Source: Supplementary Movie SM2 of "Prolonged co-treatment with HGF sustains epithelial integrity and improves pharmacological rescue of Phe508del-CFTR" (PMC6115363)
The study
The authors test how hepatocyte growth factor (HGF), given with the cystic fibrosis drugs VX-809 (corrector) and VX-770 (potentiator), affects the mutant chloride channel Phe508del-CFTR in human bronchial epithelial CFBE cells.

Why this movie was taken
It is one of five example recordings (SM1-SM5) of an iodide influx assay. Polarized CFBE cells on a filter insert stably express Phe508del-CFTR and a halide-sensitive YFP (green), which dims as iodide enters the cells. The single panel is a confocal XZ (side-view) section, 10x objective, wide pinhole. The protocol is about 10 s of baseline, then rapid apical addition of iodide with forskolin, with or without VX-770 or CFTR inhibitor 172, and about 110 s more. Pretreatments were DMSO or VX-809 for 48 h, with or without HGF for the last 24 h; which condition this movie shows is not stated. Printed clock (apparently min:s) runs 00:00 to 01:59 over 120 frames, about 1 s apart. Scale bar length not given.

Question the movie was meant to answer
Does the YFP signal change over the recording in this condition and, if so, when, how fast and by how much?

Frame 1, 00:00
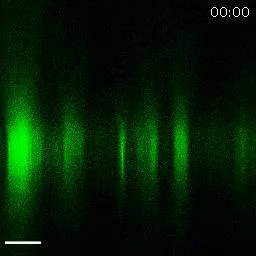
These human bronchial epithelial cells form a polarized sheet on a porous filter, with the apical membrane facing the fluid that will receive iodide. In airway epithelium, CFTR in that membrane carries chloride and other anions. It opens when cAMP-activated PKA phosphorylates its regulatory domain and ATP binds. Phe508del-CFTR misfolds, so most is retained and degraded before reaching the surface, and the few channels that arrive open poorly and are removed quickly. VX-809 improves folding and delivery, VX-770 increases opening, and HGF is being tested for whether it adds functional surface channels.

The assay will raise cAMP with forskolin while supplying apical iodide. Iodide passing through open CFTR would bind the cytosolic YFP and quench it, so the rate of dimming reports apical anion conductance.

The cells are now at baseline, before the scheduled addition, and their YFP should be essentially free of iodide. About six separate cells or small clusters fluoresce, with very unequal brightness and dim stretches between them, probably reflecting uneven reporter expression rather than different CFTR activity. Their tall profiles largely reflect poor axial resolution, not cell height. The brightest group looks saturated, which could hide early quenching, so each cell must be compared with its own baseline.

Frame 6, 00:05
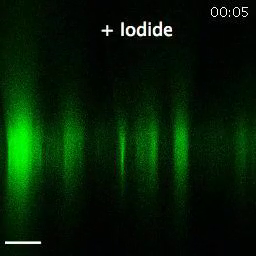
The epithelium has held a steady baseline, and the iodide challenge is now marked, at 5 s rather than the roughly 10 s in the protocol. Each fluorescent cell or cluster keeps its own YFP level through these seconds apart from flicker of about 1%, so the cells show no measurable iodide entry before the challenge. Five seconds is too short to exclude slow bleaching, so any later dimming will have to be weighed against it.

The lack of an immediate drop at the label says nothing yet about CFTR. The label may mark the start of addition rather than full mixing. Iodide must then reach the apical membrane, cross it and build up in the cytosol before it quenches much YFP. Forskolin arrives in the same solution, so adenylyl cyclase, cAMP and PKA probably need further seconds to tens of seconds to open whatever Phe508del-CFTR is at the surface. Very early entry would therefore reflect channels already active or other anion pathways.

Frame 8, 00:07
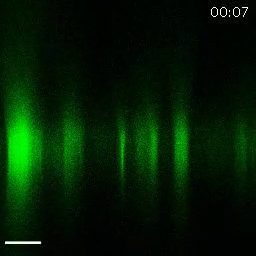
The epithelium shows no clear iodide entry in the first two seconds after the addition was marked. YFP in the narrow cell and on the flank of the brightest group is 2-3% lower, and in the other unsaturated cells about 1% or less, so any start of quenching is barely above flicker. The saturated core cannot report so small a loss. The whole sheet has meanwhile shifted slightly along its apical-basal axis, by about 4% of the scale bar and without sideways movement, which probably marks fluid arriving above it. The side-view section captures most of each cell's axial blur, so such a shift should move the signal more than remove it.

Iodide binding to YFP is known to be much faster than a second, so the sensor itself should not be what delays a response. The cytosol has probably not yet gained enough iodide, because mixing is incomplete, few anion channels are open at the apical membrane, or both. Two seconds is also short for forskolin to act through cAMP and PKA, so this argues only against a large, already-open conductance in fully mixed iodide.

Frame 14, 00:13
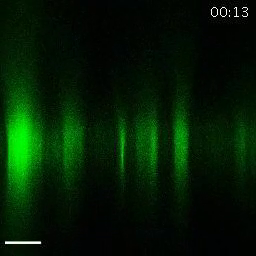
The epithelium has begun to lose YFP signal slightly, 8 s after the addition was marked. The unsaturated cells are now about 1-5% below their own baselines, most in the narrow cell and least in the middle pair, a loss hard to see by eye but shared across the sheet. The sheet has also moved a little further along its apical-basal axis, consistent with solution arriving. Summing each cell's signal through its full depth still leaves the dimming.

A little iodide may therefore be entering already, although bleaching could give some of the same loss. In YFP assays on cells whose CFTR has been activated beforehand, quenching is strong enough to be read 7 s after iodide (PMC7140603). If iodide was well mixed from 5 s, the small drop here points to a low open anion conductance: few Phe508del-CFTR channels at the surface, channels still poorly open while cAMP and PKA build up, or CFTR blocked by inhibitor 172. If the solution arrived at the protocol's 10 s, only about 3 s have passed and the response could still be developing.

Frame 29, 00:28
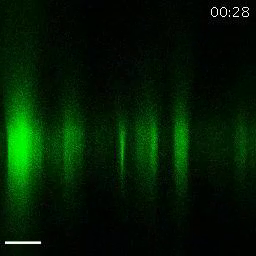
The epithelium is dimming gradually, 23 s after the addition was marked and about 18 s after the protocol's nominal time. Every unsaturated cell has lost more YFP since 13 s and now lies about 4-12% below baseline. The narrow cell has lost most and the bright cell beyond the middle pair about 9%, while the middle pair has lost least. The loss exceeds flicker and is going one way.

Slow iodide entry is a plausible cause. Bleaching could add to it but should take a similar fraction from each cell, so the threefold spread suggests that bleaching is not the whole cause. Forskolin has probably begun raising cAMP and activating PKA, yet the cells show no sudden drop. If iodide is entering, apical anion conductance is therefore modest, as expected from few Phe508del-CFTR channels at the surface, poor opening without VX-770, or partial block by inhibitor 172. Fluorescence alone cannot separate these. A large, fast conductance like that of well-activated CFTR now looks unlikely.

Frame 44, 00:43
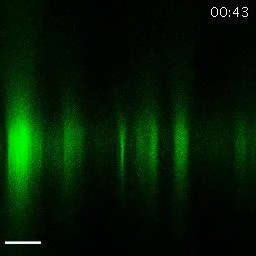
The epithelium goes on losing YFP signal, 38 s after the addition was marked. Unsaturated cells are now about 6-17% below baseline and each has dimmed a further 2-5 percentage points since 28 s, so the slight loss at 28 s was the early part of a steady decline, not flicker. The narrow cell and the bright cell beyond the middle pair still lead, and the middle pair still lags.

A small sustained iodide influx would do this, because iodide accumulates and the quench deepens. Forskolin has now had time to raise cAMP and, in many epithelial cells, would have driven substantial PKA phosphorylation of CFTR. The decline has not sped up over the last 15 s, so there is no sign of a late wave of channel opening. If Phe508del-CFTR carries this flux, it is probably few channels at the apical membrane, channels that open rarely, or channels partly blocked by inhibitor 172. Bleaching and other anion pathways remain possible contributors.

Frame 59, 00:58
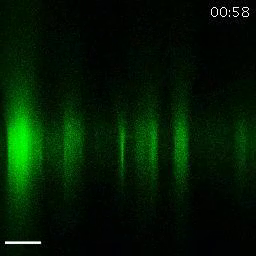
The epithelium continues its slow loss of YFP, 53 s after the marked addition. Unsaturated cells have fallen 1.5-3.3 percentage points since 43 s, to about 8-18% below baseline. The dimmer flanks of the brightest group, which are not saturated, have lost about 13%, so its bright core probably conceals a similar decline.

If this is iodide, its route is not settled. Phe508del-CFTR is the intended one, but other apical pathways, such as calcium-activated chloride channels or anion exchangers, could carry a small flux too. Iodide leaving across the basolateral membrane would also slow its build-up and flatten the quench. A fall in cytosolic pH is another possibility, because YFP halide sensors are generally sensitive to pH near the physiological range (PMC4047046). With cAMP signalling probably well advanced, the gradual course still fits scarce, rarely opening or partly inhibited Phe508del-CFTR better than a large active population. This movie alone cannot divide the loss between iodide and bleaching.

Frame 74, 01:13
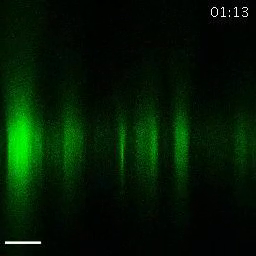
The epithelium is still dimming, 68 s after the marked addition. From 58 to 73 s the unsaturated cells lose a further 1.6-3.7 percentage points and stand about 10-22% below baseline. The narrow cell and the bright cell beyond the middle pair have now lost about a fifth of their YFP signal, twice as much as the middle pair.

All visible cells share the decline but at different paces, and none drops suddenly or alone. That pattern fits small anion conductances that differ between cells, for instance in how much Phe508del-CFTR reaches each apical membrane, though unequal bleaching or overlap of neighbours in the section could also contribute. The loss is gradual, so there is no sign of membrane rupture, which would let this cytosolic protein escape abruptly. A late surge of Phe508del-CFTR opening as cAMP and PKA activity build now looks less likely. Scarce surface channels, poor gating and partial block by inhibitor 172 remain indistinguishable here.

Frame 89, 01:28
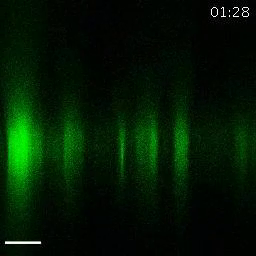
The epithelium keeps losing YFP, but more slowly, 83 s after the marked addition. From 73 to 88 s the unsaturated cells lose about 1-3 percentage points, reaching 11-24% below baseline. The narrow cell's fall belongs to this longer decline, which its neighbours share.

The slowing has several possible causes: cytosolic iodide may be approaching a balance between apical entry and basolateral exit, its inward gradient may be shrinking, or bleaching may be decelerating. Whichever dominates, continued forskolin exposure is not visibly recruiting more Phe508del-CFTR activity, because the rate of dimming is falling rather than rising. The apical membrane is therefore probably modestly permeable to iodide at most, not sealed to it. The unequal losses between cells should be read with care, because some profiles may blend several cells and the dim ones report poorly.

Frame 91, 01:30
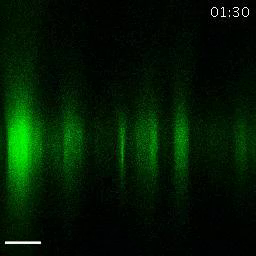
The epithelium shows no real change in iodide content over these two seconds, 85 s after the marked addition. All the cells look about 1.5-2.5% brighter for a moment, and the faint farthest cell more, but the space above the sheet brightens with them. This is therefore better read as a brief change in recorded brightness than as iodide leaving the cells. Each cell remains well below its starting level, with the narrow cell and the bright cell beyond the middle pair about a fifth down.

So short an interval adds little about slow entry, but it shows no abrupt opening of an apical anion pathway. Any iodide flux must still be small and gradual, as expected if Phe508del-CFTR is scarce at the surface, seldom open or partly blocked by inhibitor 172.

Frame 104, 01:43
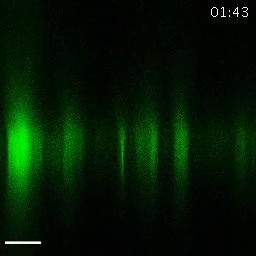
The epithelium has resumed its slow dimming, 98 s after the marked addition. Unsaturated cells are now about 12-27% below baseline, roughly 0.5-4 percentage points lower than at 88 s. The bright cell beyond the middle pair and the narrow one have lost about a quarter of their YFP signal, and the flanks of the brightest group about a fifth.

Lack of driving force is an unlikely reason for the slow pace. If iodide reached the apical surface, its gradient into an almost iodide-free cytosol would be steep. The cell's negative interior would oppose entry, but in comparable assays iodide enters readily once CFTR is open. Limited permeability remains the better explanation, with Phe508del-CFTR too scarce, too rarely open or partly inhibitor-blocked for a fast quench. The slow decline does not identify the pretreatment: weakly corrected cells without acute potentiation could give it, and so could better corrected cells exposed to inhibitor 172.

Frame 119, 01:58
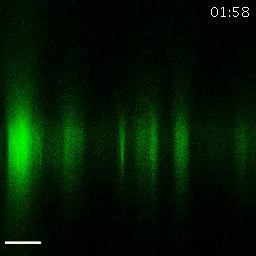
The epithelium ends the recording clearly dimmer than it began, 113 s after the marked addition. From 103 to 118 s the unsaturated cells lose only about 1-2 percentage points more, ending roughly 13-27% below baseline. The middle pair has lost least, the narrow cell and the bright cell beyond the pair most. The signal has not reached a plateau.

For the assay's question, these cells show a slow, partial loss of YFP that becomes measurable within a few seconds of the marked addition, is fastest in the first half-minute and then slows. If this is mainly iodide, Phe508del-CFTR or another apical pathway carried a small sustained flux, without the steep early quench of a large active conductance. Whether channels were few at the surface, seldom open or partly blocked by inhibitor 172 needs the stated conditions. Dividing quench from bleaching needs the same illumination without iodide.

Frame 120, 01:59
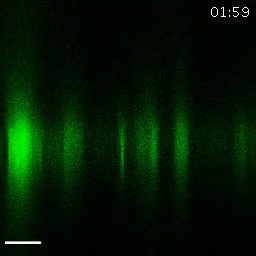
The epithelium shows no change in iodide content over this last second, 114 s after the marked addition. Each cell's YFP stays within its usual flicker, so the recording closes without a sudden late quench, at the reduced level built up by the long decline. One more second adds almost nothing about slow entry.

If the decline is largely iodide, Phe508del-CFTR probably stayed too scarce at the apical membrane, too rarely open or too blocked by inhibitor 172 to carry a fast flux, but the apical membrane was not closed to anions. Other apical pathways could share that flux, and bleaching part of the loss. The trace alone cannot show whether HGF or VX-809 changed channel number.

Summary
These bronchial epithelial cells use cytosolic YFP to report iodide entry. Forskolin should raise cAMP and activate PKA, which opens whatever Phe508del-CFTR has reached the apical membrane; iodide passing through it quenches YFP. From 00:00 to 00:05 the cells held a steady baseline, and the addition was marked at 00:05, earlier than the protocol's roughly 10 s. Within a second or two the whole sheet shifted slightly along its apical-basal axis, probably as fluid arrived, and by 00:13 the unsaturated cells had dimmed by about 1-5%.

The decline then continued in every cell, to about 4-12% by 00:28, 8-18% by 00:58 and 13-27% by 01:58. It was fastest in the first half-minute and slowed later, without a sudden drop or a plateau. This is consistent with a small, sustained iodide influx plus some bleaching. Apical anion conductance was probably modest, with Phe508del-CFTR scarce, poorly open or partly inhibited.

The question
The YFP signal does change: slowly, partially and in all visible cells. Loss becomes measurable within about 3-8 s of the marked addition. Its mean rate is roughly 13-15% per minute up to 00:30 and about 9-11% per minute afterwards. Most unsaturated cells reach half of their final loss by about 00:42-00:45, the narrow cell by about 00:33. Summed over the sheet, YFP ends about 19% below baseline. These are changes in displayed brightness; the saturated core of the brightest group understates its own loss.

The four companion recordings place this condition in the middle. Over the same two minutes, two lose only about 5% and 10%, and the others about 23% and 38%, the last already 14% down by about 00:12. So this kind of preparation can show a fast response, and if illumination was equal, bleaching probably accounts for no more than 5-10 of the 19 points here. That comparison favours some real iodide entry but does not prove it. Nor does the movie identify the pretreatment, inhibitor use or HGF effect.

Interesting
First, the cells differ greatly in YFP although the reporter is stably expressed. This could reflect promoter silencing, a mixed clone or cell state; the difference is clear, its cause is not. Sorting bright and dim cells, then measuring reporter and CFTR levels and ionophore-driven quenching, would show whether bright cells represent the sheet.

Second, the cells dim unequally: the middle pair loses about 13%, the narrow cell and the bright cell beyond the pair about 27%. Uniform bleaching would not give a twofold spread, so cells may differ in apical Phe508del-CFTR activity. Confidence is moderate, because profiles may overlap. Single-cell traces with and without iodide, and with inhibitor 172, followed by surface CFTR staining of the same cells, would test this. Timing matters too: a later study with this cell model stimulated CFTR for 30 min before iodide (PMC8727755), which would remove cAMP build-up as a cause of slow onset.

Third, one cell keeps a narrow, bright profile beside much broader ones and is among the fastest to dim. It could be a compressed or extruding cell, or merely one cut at its edge by the section; the last is quite possible. An XY stack with junction, nuclear and caspase-3 markers would distinguish these. If it is extruding, it should be excluded, because its membrane permeability may not represent the intact epithelium.

